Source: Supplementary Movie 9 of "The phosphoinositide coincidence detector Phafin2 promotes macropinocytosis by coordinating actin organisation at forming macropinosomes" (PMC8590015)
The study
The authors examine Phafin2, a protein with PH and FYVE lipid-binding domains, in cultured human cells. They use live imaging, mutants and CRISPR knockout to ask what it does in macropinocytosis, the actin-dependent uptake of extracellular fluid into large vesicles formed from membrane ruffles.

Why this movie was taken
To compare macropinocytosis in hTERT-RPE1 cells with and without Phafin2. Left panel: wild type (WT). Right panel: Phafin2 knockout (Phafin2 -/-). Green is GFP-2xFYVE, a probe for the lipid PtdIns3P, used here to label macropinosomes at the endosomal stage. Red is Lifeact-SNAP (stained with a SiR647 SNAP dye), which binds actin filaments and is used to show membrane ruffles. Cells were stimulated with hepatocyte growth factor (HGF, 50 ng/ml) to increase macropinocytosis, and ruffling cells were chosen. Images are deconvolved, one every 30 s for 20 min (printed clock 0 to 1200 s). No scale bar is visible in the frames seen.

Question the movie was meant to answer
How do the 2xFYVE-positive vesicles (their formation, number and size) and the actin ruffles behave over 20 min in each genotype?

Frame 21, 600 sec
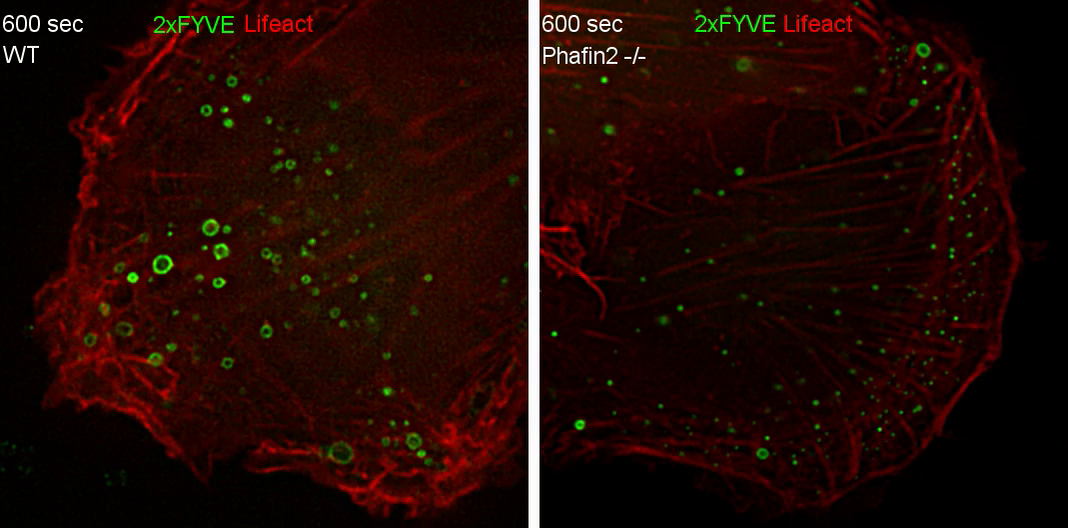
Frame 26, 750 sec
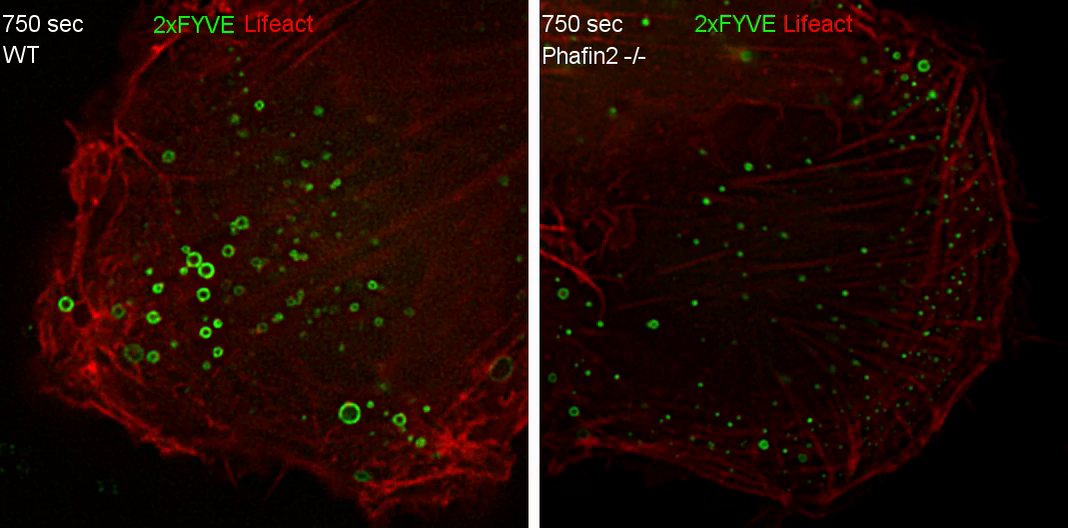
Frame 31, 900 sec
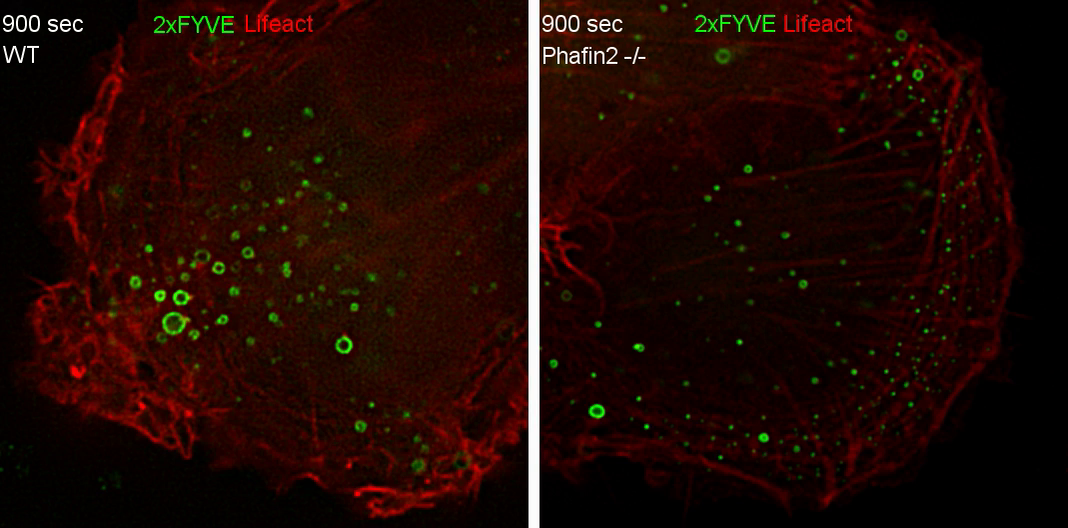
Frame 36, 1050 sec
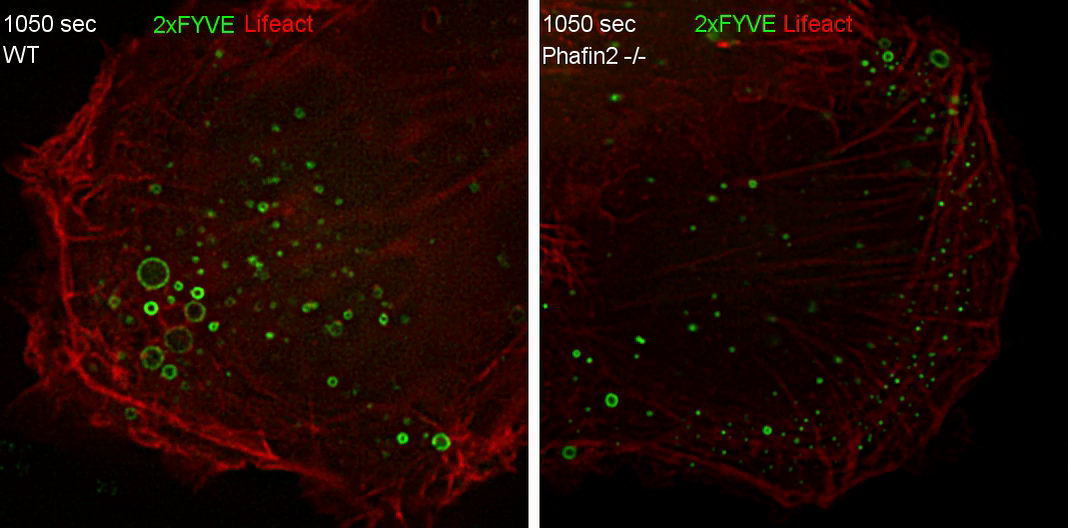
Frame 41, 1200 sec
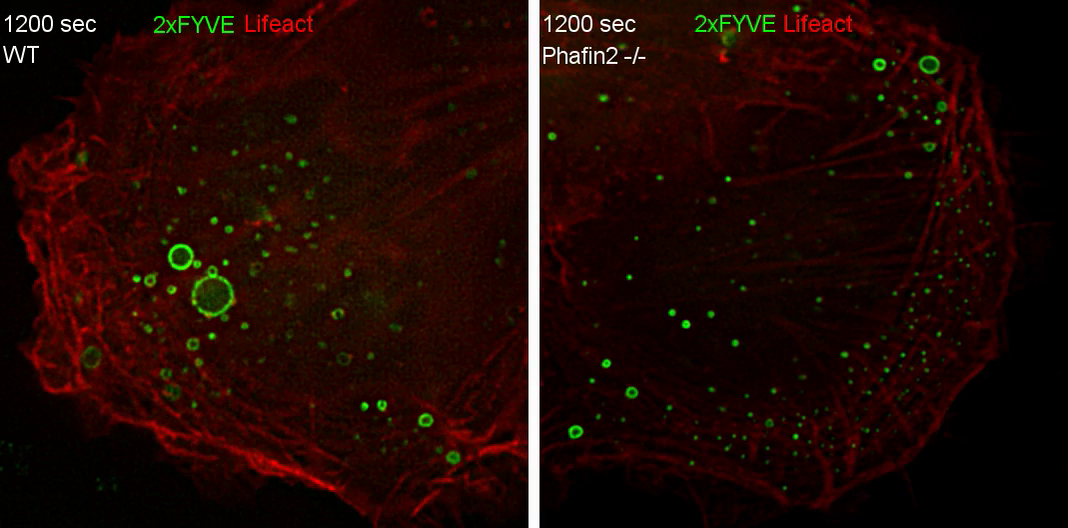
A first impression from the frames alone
Fusion may be restricted to young, weakly PtdIns3P-positive macropinosomes, while touching bright ones stay separate. Two bright wild-type rings touch from about 720 to 840 s without merging. A small bright ring also sits against a larger one from 900 to 990 s and both persist. The probable fusions each include a weakly labelled partner: knockout at 780-810 s, and wild type at 1080-1110 s and 1140-1170 s. A strongly labelled vacuole beside the final wild-type site never joins. If real, contact is not limiting and there is a fusion-competent window early in PtdIns3P build-up, or fusion needs one low-tension partner. That homotypic fusion needs PtdIns3P is known; a limit at high PtdIns3P is my inference. Depth overlap could mimic contact or fusion.

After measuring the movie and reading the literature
Few contacts; no proven early-only fusion window
Vesicles do merge in this movie, and one strongly labelled vesicle takes part, but close contacts are too few, too briefly sampled and too changeable in brightness to show that fusion is limited to young, weakly labelled macropinosomes.

Macropinosomes are large fluid-filled vesicles that gain the lipid PtdIns3P, marked green here, as they mature. The first reader proposed that only young, weakly labelled ones fuse, while bright ones touch and stay apart.

What cannot be tested comes first. The movie is one plane every 30 s, with no content dye and no depth, so fusion per contact time by brightness cannot be measured. My automatic score of contacts did not recover the mergers I can see, so its finding of no bright-bright merger (0 in 5 pair-frames, 3 pairs, one unresolved) is not a valid negative. It also means I have no bright-bright merger in this movie to refute the idea outright.

The mergers are there: one clear and two likely. At frames 37-38 two rings become a heart-shaped vacuole with bright patches, which rounds to 16.5 px; adding the two areas predicts 15.4. One partner has a rim of 219, in the top quarter, and the other 121, near the median of 133. This is not fusion of faint vesicles.

The evidence for bright pairs refusing to fuse is thin. The pair said to touch from 720 to 840 s is about 4 px apart in two frames and 7-9 px in three. The pair that fused was about 7 px apart one frame earlier. Brightness is a poor clock: one ring reads 252, 93 and 219 in successive frames, and 15% of 202 linked steps change at least twofold. Movement through focus is the likely cause, but untested.

Two faster movies speak against a weak-partner rule. In Movie 2 two Phafin2-coated rings touch and open into one at 60 s; the smaller is the brighter. In Movie 10 a saturated vesicle probably merges with a labelled ring, although that ring's brightness also swings without fusion. Contacts that do not fuse also occur: a large vesicle in early PtdIns3P gain beside a bright ring in Movie 10, and the new Movie 2 vacuole beside a third ring for at least 15 s.

The source paper already scored fusion by stage: none in the first Phafin2 phase, nearly all touching vesicles in the second, PtdIns3P-rich phase. A late end to competence is published in Dictyostelium for fusion with phagosomes.

I conclude that the fusions are ordinary and the restriction is a small-sample impression. A lower rate between two bright vesicles remains open, at about 6%. Fast volumes with two dextran colours would decide.

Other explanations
1. Fusion competence falls at high PtdIns3P. About 0.06. For: each of the 3 Movie 9 mergers has a partner below the median rim value, and no bright-bright merger was identified. Against: bright partners fuse with others. Counting 3 mergers against 2 bright pairs gives at best p=0.1 by exact test (my arithmetic). The bright vacuole beside the last merger is not shown to touch it.

2. Depth overlap or axial motion makes false contacts and false brightness classes. About 0.5 as a contributor to the best explanation (not exclusive). For: neighbours change out of step (left/right 238/122 at f24, then 210/244 at f26). Against: no z-stack, so untested.

3. One low-tension or large young partner is needed. About 0.05. For: the faint f39 partner is irregular. Against: round rings fuse in Movies 2 and 9; tension not measured.

4. Rab5-to-Rab7 conversion ends homotypic fusion. About 0.1; not testable without a Rab marker.

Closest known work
Nearest: PMC8590015 (source, opened). Same cell type; fusion depends on stage. It shows when competence begins and that PtdIns3P-positive vesicles readily fuse; it does not split them by age or brightness.

PMC13143211 (opened; Dictyostelium): macropinosomes fuse with phagosomes only at 2-8 min, when they carry PI(3)P and PI(3,5)P2; aged ones give about 20% of the delivery. Also a window, but for another target and PIP-positive, not PIP-low. It also sees macropinosomes fuse with each other using two dextran colours.

PMC8980073 (opened; Dictyostelium): Rab5 early macropinosomes fuse with Rab7 late ones; no brightness rule.

PMC10309190 (opened): nothing on homotypic fusion windows in the passages returned.

PMC514490 (abstract only): Rabankyrin-5, a PI(3)P-binding Rab5 effector, stimulates early endosome fusion and is on macropinosomes.

Left as new: only an untested question, whether two PtdIns3P-rich macropinosomes fuse less often.

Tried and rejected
- Automatic score of contacts by brightness and outcome: 22 pair-frames, 12 without an outcome; missed the visible WT mergers, so not used as a negative. Its one 'merge' (f1-2, two rings of rim about 70) was not confirmed by eye.
- Predicting rim value after fusion: 154 against 141 for f37-39, but 102 against 153-174 for f39-41, so brightness does not add up reliably.
- WT f30-32, r 7.5 to 12 px with dimming beside a faint ring: possible fusion, but predicted r is 11.0 and the rim misses (132 predicted, 71 seen); not counted.
- Automatic gap in Movie 10: the fits jumped and the script stopped; that contact is by eye. Movie 2 merged-vacuole fits at 85 and 95 s are unreliable.

